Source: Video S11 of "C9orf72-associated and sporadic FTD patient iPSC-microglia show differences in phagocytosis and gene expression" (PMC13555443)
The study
The authors make microglia-like cells from induced pluripotent stem cells (iPSCs) of healthy donors and of behavioural variant frontotemporal dementia patients, either sporadic or carrying the C9orf72 repeat expansion, and compare the cells.

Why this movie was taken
It is one of 16 movies of a phagocytosis assay covering eight donor lines, each with or without 24 h of prior serum starvation. This one is probably line Ftd_4, from a sporadic patient without the expansion, not starved beforehand. Zymosan particles carrying a pH-sensitive dye (pHrodo; red/orange, brighter in acidic surroundings) were added in serum-free medium. Single panel: brightfield (grey) overlaid with the red channel, 20x objective, IncuCyte S3. One image every 30 min; printed clock 0 h to 7 h. Printed scale bar 200 µm; field 0.53 x 0.40 mm.

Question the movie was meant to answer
Do these cells take up the particles, and how do the red signal and the cells behave over time?

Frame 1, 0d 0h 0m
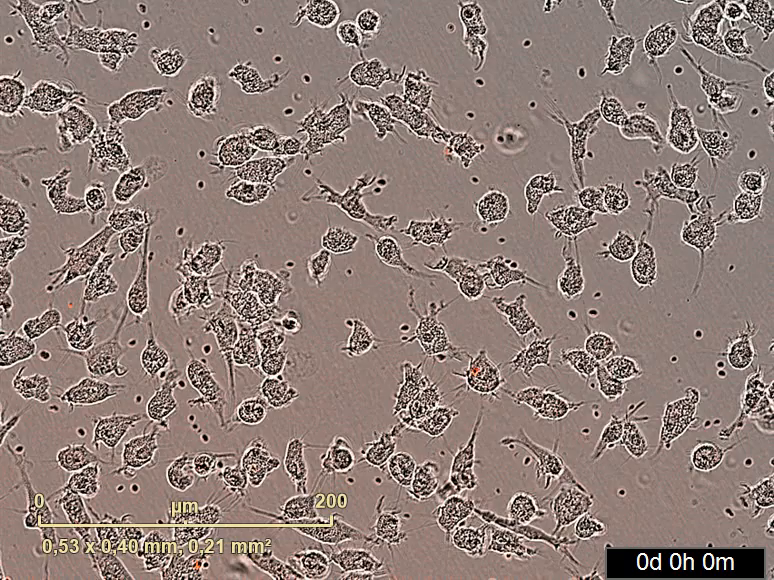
These are human microglia-like cells made from iPSCs, probably from a patient with sporadic frontotemporal dementia, and the assay tests their core macrophage function: engulfing and acidifying particles. Zymosan is yeast cell wall, rich in β-glucan. In other macrophages, Dectin-1, TLR2 and complement receptor 3 bind it, actin then drives a membrane cup around it, and the sealed phagosome acidifies through the V-ATPase proton pump as it fuses with endosomes and lysosomes. The pHrodo dye brightens with that acidity, so its signal reports delivery into an acidic compartment, and binding or a neutral, newly closed phagosome would stay dim.

At time zero the cells are attached and mostly still unloaded. They range from rounded to polarised with long processes, and many bear fine, spiky, filopodia-like protrusions that could help capture particles. Their granular cytoplasm suggests many vesicles, though brightfield cannot identify them. The small dark bodies of a few micrometres between the cells are probably free zymosan, and some already touch cell edges or processes. The pHrodo signal is confined to a few spots, including one within a spiky cell, so a few particles may have been taken up before the first image. Nearly all the acidification capacity remains to be tested.

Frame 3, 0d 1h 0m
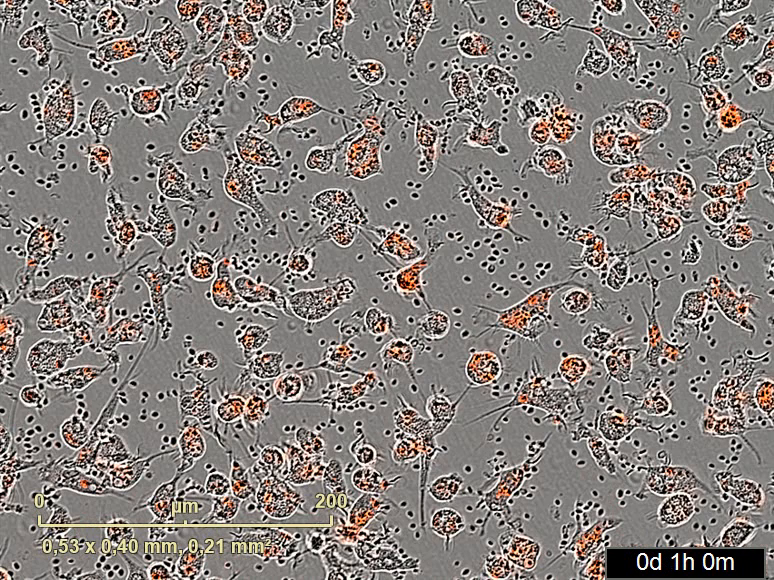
The cells are now engulfing zymosan and acidifying it. Within 30 min many already hold small pHrodo-positive spots, and by 1 h most have some signal, with several packed with bright compartments. The many particles lying free between cells stay dark, so the dye is reporting acidic phagosomes rather than mere contact. In mouse macrophages, phagosomes around heat-killed Candida turn acidic within a few minutes of engulfment (PMC4324242), which fits this early onset.

Particle supply probably sets part of the pace: by 30 min zymosan in the open spaces is roughly four times as dense as at time zero, most likely because it has sedimented onto the cells. Loading is uneven, and some cells with particles at their edges remain dim. They may have bound without engulfing, or hold phagosomes not yet acidified. Rounded and elongated cells alike are positive, so neither shape is required for uptake.

Over the first 30 min far more cells become smooth and round, though a star-shaped cell and several polarised ones keep their form. The spiky outlines of time zero have probably been pulled in, perhaps in response to the medium change or to particle contact; some round cells may also be newly settled. The view then moves to a part of the layer that cannot be matched, so single cells cannot be followed from 30 min to 1 h.

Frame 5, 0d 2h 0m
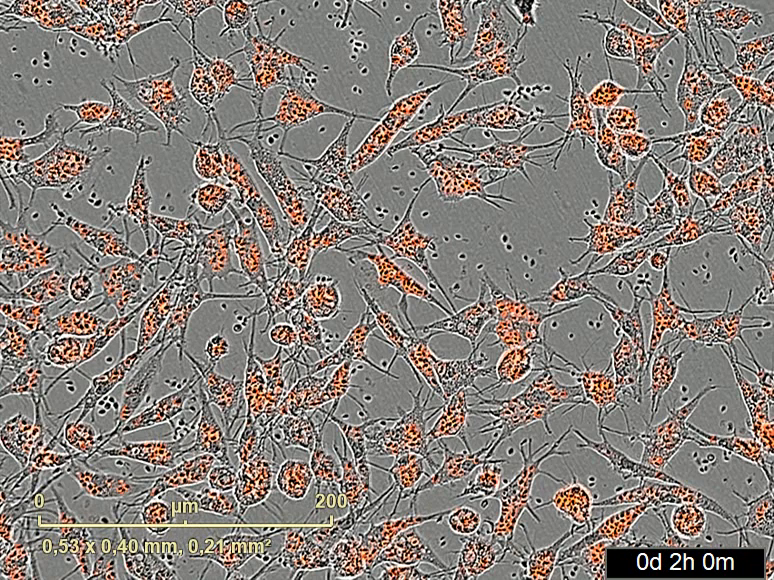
The microglia-like cells have taken up most of the zymosan within reach, and their phagosomes are acidifying. The fastest phase fell between 1 h and 1.5 h: the pHrodo-positive area more than doubled while free particles in the open spaces became about half as dense. The same cells can be matched across that step, so the loss is not a move to a cleaner area, and engulfment is the likeliest reason. From 1.5 h to 2 h a cell beside the large gap, partly dim with particles at its edge, fills with acidic compartments. Free particles thin by a further third or so, so late uptake is still feeding the signal, and maturation of phagosomes already inside probably adds to it.

The cells have also changed shape abruptly: most of those that were round at 1 h have spread or elongated by 1.5 h, sending long, spiky processes to neighbours, although some loaded cells stay round. Actin remodelling probably drives this, perhaps triggered by β-glucan signalling; in macrophages, internal membrane is delivered to the surface during phagocytosis (PMC6089528), which could supply some of the area. Recovery from medium change could also explain it, and without a particle-free control the two cannot be separated.

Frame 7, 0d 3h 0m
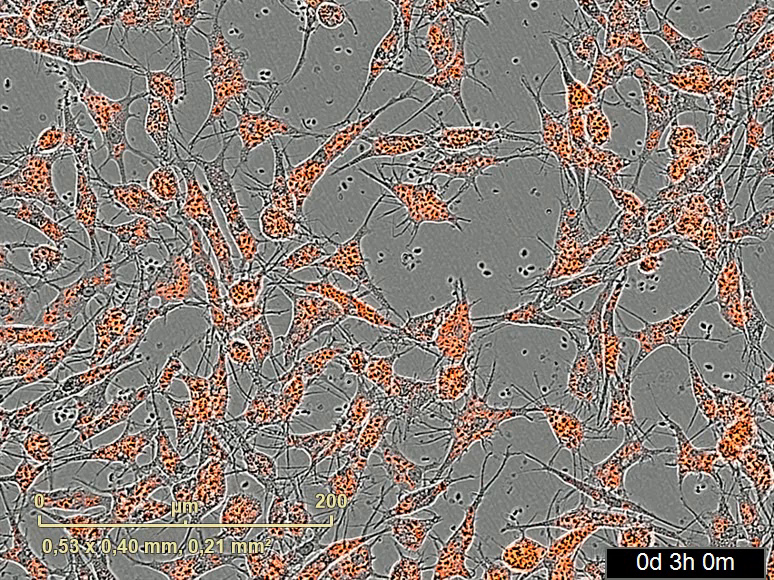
The microglia-like cells are now filling up with acidic cargo. Cells that were partly dim at 2 h, including the elongated ones bordering the large gap, now carry pHrodo signal through most of their bodies, and the positive area has grown by about a third in the hour. Free zymosan keeps thinning over the same time, so late captures probably account for part of the rise. Further maturation of older phagosomes may add to it, though in mouse macrophages phagosomes around killed fungi become acidic within minutes (PMC4324242), so slow proton pumping alone need not explain an hour-long increase. Some particles in the gap and in a clump beside the elongated cells stay dark, so local access still limits uptake.

Loaded cells keep remodelling. A large round cell packed with acidic compartments has probably flattened into a polygon between 2.5 and 3 h. A flat neighbour beside the gap meanwhile drew in its spread body and became narrower and spikier. A full load therefore does not immobilise the cytoskeleton, and rounding here need not mean death. Acidic cargo stays largely in cell bodies, leaving the thin processes mostly unlabelled and free to probe, perhaps because vesicles move inward along microtubules.

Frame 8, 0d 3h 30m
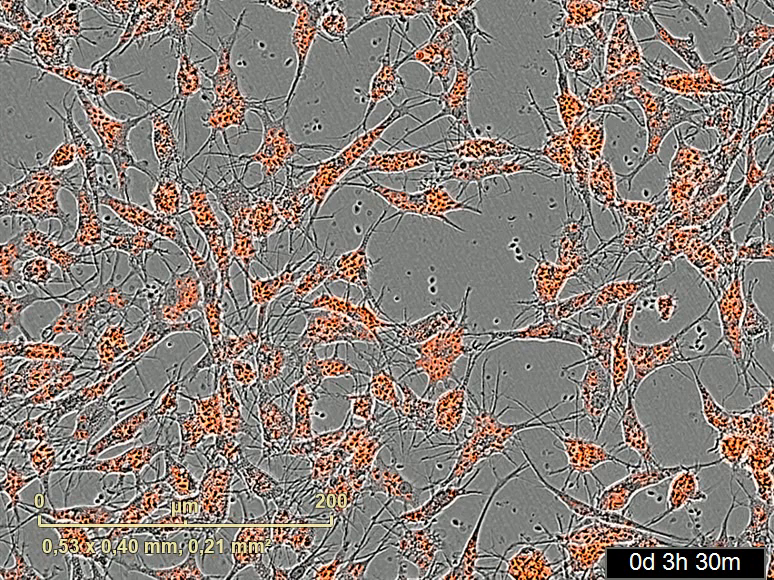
The microglia-like cells now change shape more than they change load. pHrodo signal is about as widespread and strong as at 3 h, so phagosome acidification is probably nearing a balance, with little new cargo arriving. Particles still lie dark in the large gap, though some have shifted position, probably by drifting since no cell touches them there.

Remodelling continues in fully loaded cells. The spiky, many-pointed cell at the upper edge of the gap has stretched into a spindle with tapered ends, and most of its acidic cargo now crowds toward one end. At the lower edge, a narrow loaded cell has spread into a broad polygon. These opposite changes within 30 min suggest local actin protrusion and contraction rather than one shared response to the meal. Inside the dense cluster to the left of the gap, a round, packed cell is no longer evident and a polarised one lies nearby, possibly the same cell, again arguing against rounding as a sign of death.

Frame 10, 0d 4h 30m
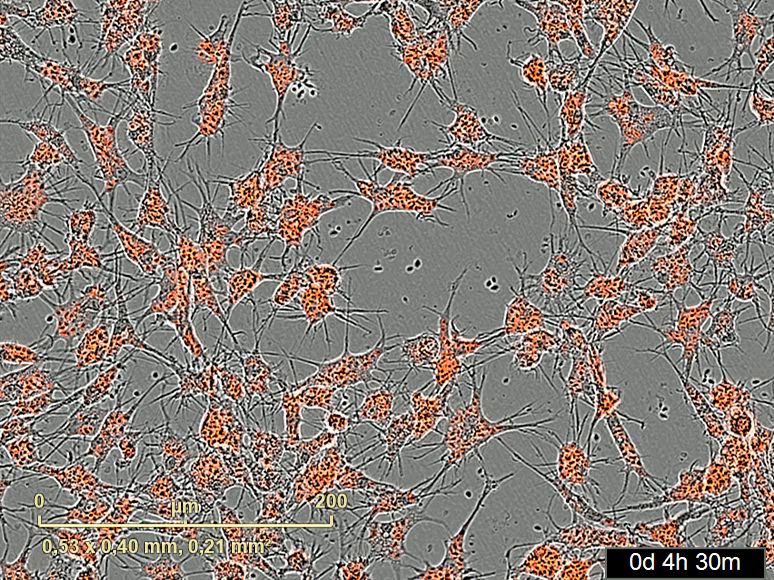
The microglia-like cells keep their acidic load while rearranging on the substrate, several of them becoming more compact. pHrodo signal is about as strong and widespread as an hour ago, which fits cargo held in acidic phagolysosomes with little fresh uptake or loss.

Most of the compaction came in the last 30 min. The long loaded cell at the gap's upper left is no longer stretched out, and compact cells sit nearby. Two or three packed cells at the gap's left edge have drawn together, opening bare substrate around them. Actomyosin contraction and detachment probably drive this. Thin spikes radiating from them may be filopodia or retraction fibres left behind. The broad polygon at the lower edge has narrowed again and sent a process into the gap, so its earlier spreading was reversible.

The spindle at the upper edge now reaches with a thin process toward the left-hand cluster. A clump of particles rests dark against a cell in the upper field, consistent with contact without acidification.

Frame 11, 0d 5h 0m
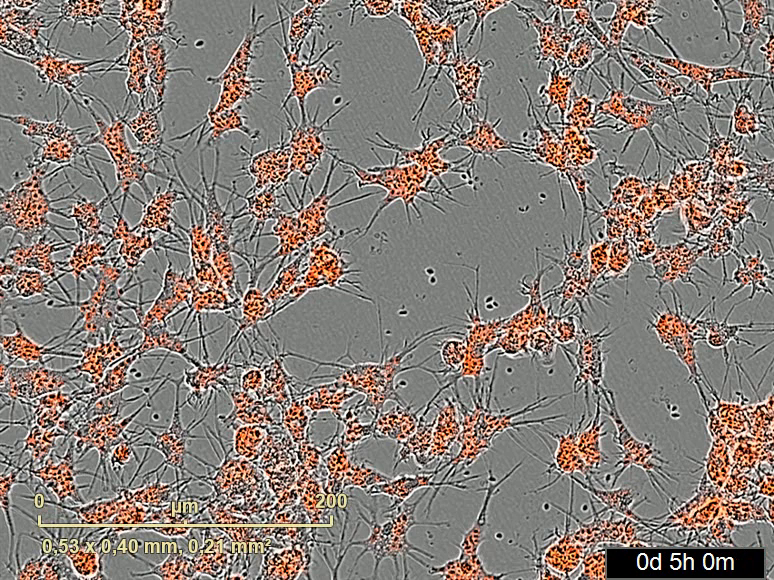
The microglia-like cells are gathering into tighter groups while their acidic load stays about constant. On the right, scattered packed cells now form a crowded arc around a small opening, and a dense block has formed in the lower right. At the gap's upper edge, the row of cells bridging to the left-hand cluster has drawn together to the right. The former spindle has shortened into a spiky body pressed against a neighbour, and its link to the cluster has been reduced to one slender strand, which still holds. The loaded cells at the gap's left edge have instead lined up and lengthened, so compaction is not uniform.

Actomyosin contraction with cell–cell adhesion probably drives this, perhaps guided by chemoattractants from activated neighbours. Weakening attachment in serum-free medium would look similar.

The dark clump beside the upper cell has gone from its place. That cell may have engulfed it, but dislodgement is equally possible. Free particles in the gap remain dark and only drift, so new cargo is now minor.

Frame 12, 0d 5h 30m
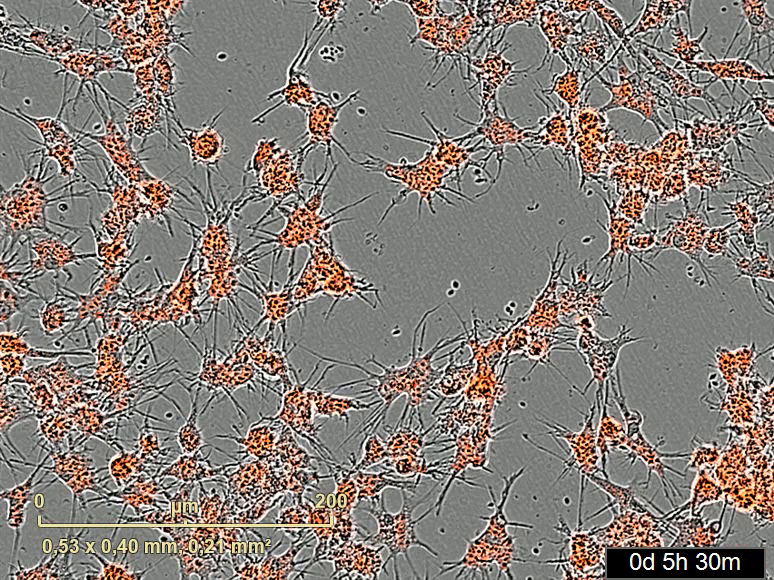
The microglia-like cells continue to aggregate, and bare substrate is widening between their groups. On the right, the arc of packed cells has collapsed inward, closing most of its small opening to form a dense mass. The lower row no longer meets it, so the large gap now joins the bare area to the right. The tailed cell and its small neighbour there have left their places, and a loaded cell now caps the lower-right block, probably one of them pulled in along its process.

Actomyosin tension across adhesive contacts, exceeding grip on the substrate, would explain cells clumping while links between groups break. Contraction is not universal: a weakly pHrodo-positive cell beside the lower row has broadened and sent a branched process into the new space. At the gap's left edge, the recently lengthened cells have drawn into a spiky triangle.

Overall pHrodo signal has changed little. It looks denser where cells pile up, which need not mean greater acidity. A loose clump of dark particles again lies in the open, close to where one had vanished by 5 h. If it is the same clump, it was displaced rather than eaten. Particles in the open remain dark, so regrouping has brought no obvious new uptake.

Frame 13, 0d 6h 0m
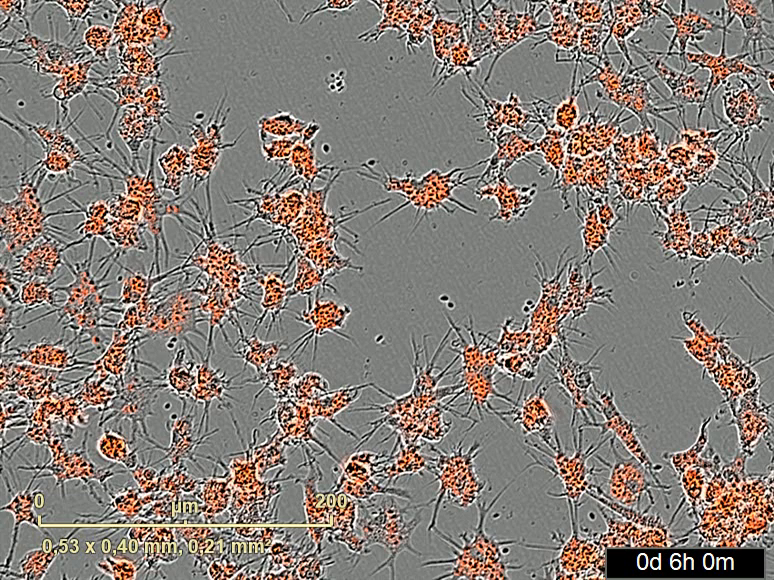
The microglia-like cells are still pulling into compact groups, and links between groups keep breaking. The two cells that bridged the top of the gap have left their places, while tight, bright-edged bodies sit lower down, probably the same cells retracted. At the gap's left edge, the spiky triangle has apparently merged into a column of packed cells, with one loaded cell left alone below. The lower row has split into separate clumps, and the upper-right mass has lost its continuous lower limb. These breaks fit contraction outpulling weak attachments, as suggested earlier.

Protrusion continues too: loaded cells beside the lower-right block now form a slender chain reaching into bare space. The weakly positive cell below the row has narrowed and withdrawn its branch, so its spreading was transient.

Overall pHrodo signal is little changed, and free particles stay dark. A few loaded cells now look smooth or blurred with few spikes, perhaps from flattening, lifting or early damage; one image cannot say which.

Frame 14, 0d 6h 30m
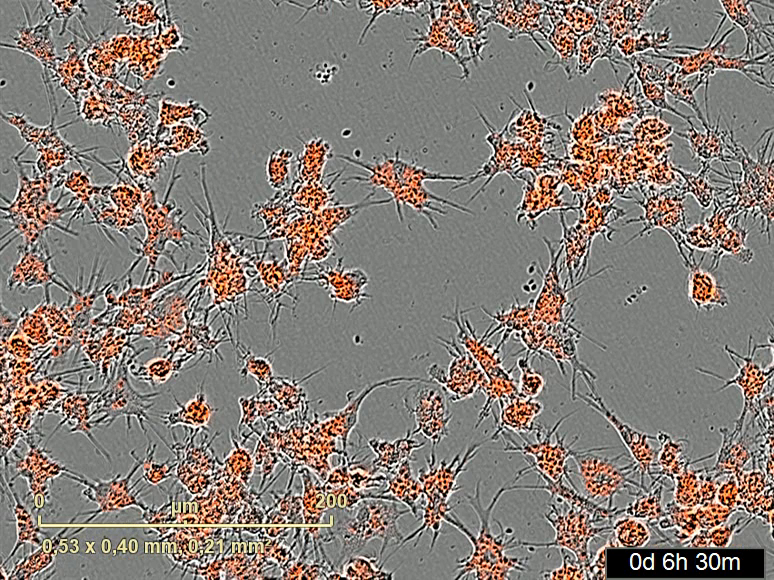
The microglia-like cells keep packing together, while a few long links between groups are stretched or newly made, so contraction and protrusion run side by side. The upper-right group has rounded into a tighter mass, and the bright-edged bodies at the gap's left now largely join the column below. The slender chain above the lower-right block has collapsed, leaving a spiky loaded cell near the right edge, so that extension was transient. The cell standing alone in the gap is still tethered to the right-hand group. The fine strands left from its earlier row of neighbours are now a straight process reaching that group, which suggests tension, and thin processes meet on its other side too. A broad loaded cell in the lower-left group has meanwhile sent a new long, curved process toward the lower row. Actin protrusion probably tests for contacts, which actomyosin then pulls on or loses.

Two smooth, blurred cells, one in the left cluster and one above the lower-right block, keep their place and signal, which argues against rapid lysis or detachment, though not against slower damage.

Overall pHrodo signal is steady and open-field particles stay dark, so the cells still hold acidic cargo without obvious new uptake.

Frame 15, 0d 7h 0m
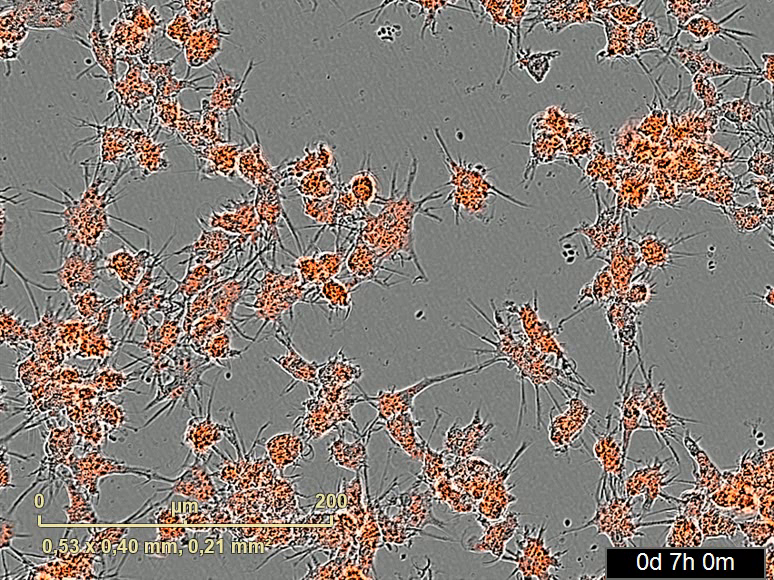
The microglia-like cells end the movie still loaded and still remodelling. The view shifted, but free particles and cell groups can be matched across it. The isolated cell in the gap has lost its reach to the right-hand group and become compact, so the last strand of that older bridge has given way. The upper-left chain now meets the loosened column at the gap's left, where a broad, spiky loaded cell has spread. Below, two round packed cells beside the lower row are no longer distinct, and one compact loaded cell lies apart. The long curved process from the lower-left group has persisted and straightened toward that row, probably under actomyosin tension.

The smooth, blurred cell in the left cluster keeps its signal, while the other cannot be traced confidently.

Overall pHrodo signal has held near its plateau since about 3.5 h, and free particles remain dark. These cells take up and acidify zymosan mostly within three hours, then hold it in acidic phagolysosomes. Digestion cannot be judged, because pHrodo reports acidity only.

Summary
These human iPSC-derived microglia-like cells bind zymosan, enclose it and acidify the phagosome, which brightens pHrodo. At 0 h the attached cells, rounded to polarised, were almost unlabelled. Acidic spots appeared in many cells by 30 min and in most by 1 h. Free particles in the open spaces became about half as dense between 1 and 1.5 h, within one matched field, and signal rose fastest then. It kept rising to about 3 h, probably through late captures with some further phagosome maturation. From about 3.5 h the load stayed near a plateau, consistent with cargo retained in phagolysosomes and a shortage of reachable particles.

The cells' shape followed a different course. Many became smooth and round by 30 min. Between 1 and 1.5 h most spread and elongated, and by 3 h they bore many long, spiky processes. They became more compact from about 4–4.5 h. Between 5 and 7 h they gathered into clumps, broke links and opened bare substrate, which roughly doubled from about a fifth of the field at 3.5 h to two fifths at 7 h, while some still extended transient processes. Actin protrusion, actomyosin contraction and cell–cell adhesion probably drive this, but β-glucan signalling, medium change and serum-free conditions cannot be separated as triggers.

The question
Yes, these cells very probably take up zymosan and acidify it. The movie answers clearly on the signal's timing and on visible cell behaviour, but only partly on mechanism. pHrodo-positive area was nearly absent at 0 h, about 2% of the field at 1 h and 8.5% at 3 h, then stayed between 8 and 10% through 7 h. It lies within cell bodies, while free particles stay dark. The cells rounded early, spread from 1.5 h, became more compact by 4.5 h and were clumped at 6 and 7 h. Without an uptake-blocked control or calibrated intensities, engulfment and acidification rates cannot be separated. This single movie cannot show effects of disease or starvation.

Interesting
First, spreading gives way to aggregation after loading has levelled off (3 to 7 h). I am confident of the sequence but not its cause, which could be activation, contractility or weakening attachment. Two companion movies show the same uptake followed by long processes, but less late opening of bare substrate, so the strength of the late step varies between wells or lines. Particle-free and serum-containing controls, plus a myosin II inhibitor such as blebbistatin, would test this.

Second, neighbouring cells differ in pHrodo signal even at 3 h. I am fairly sure of the difference, though cell thickness and overlap contribute. It could reflect particle access, receptor level or lysosomal capacity. Pairing pHrodo with a pH-insensitive zymosan label and Dectin-1 staining would separate uptake from acidification.

Third, a few loaded cells look smooth and blurred, with diffuse signal, at 6–6.5 h. They could be flattened, lifted or damaged, perhaps after lysosomal injury. My confidence is low because focus could explain the look. Focus stacks, a viability dye and galectin-3 puncta, which mark damaged lysosomes, would distinguish these.

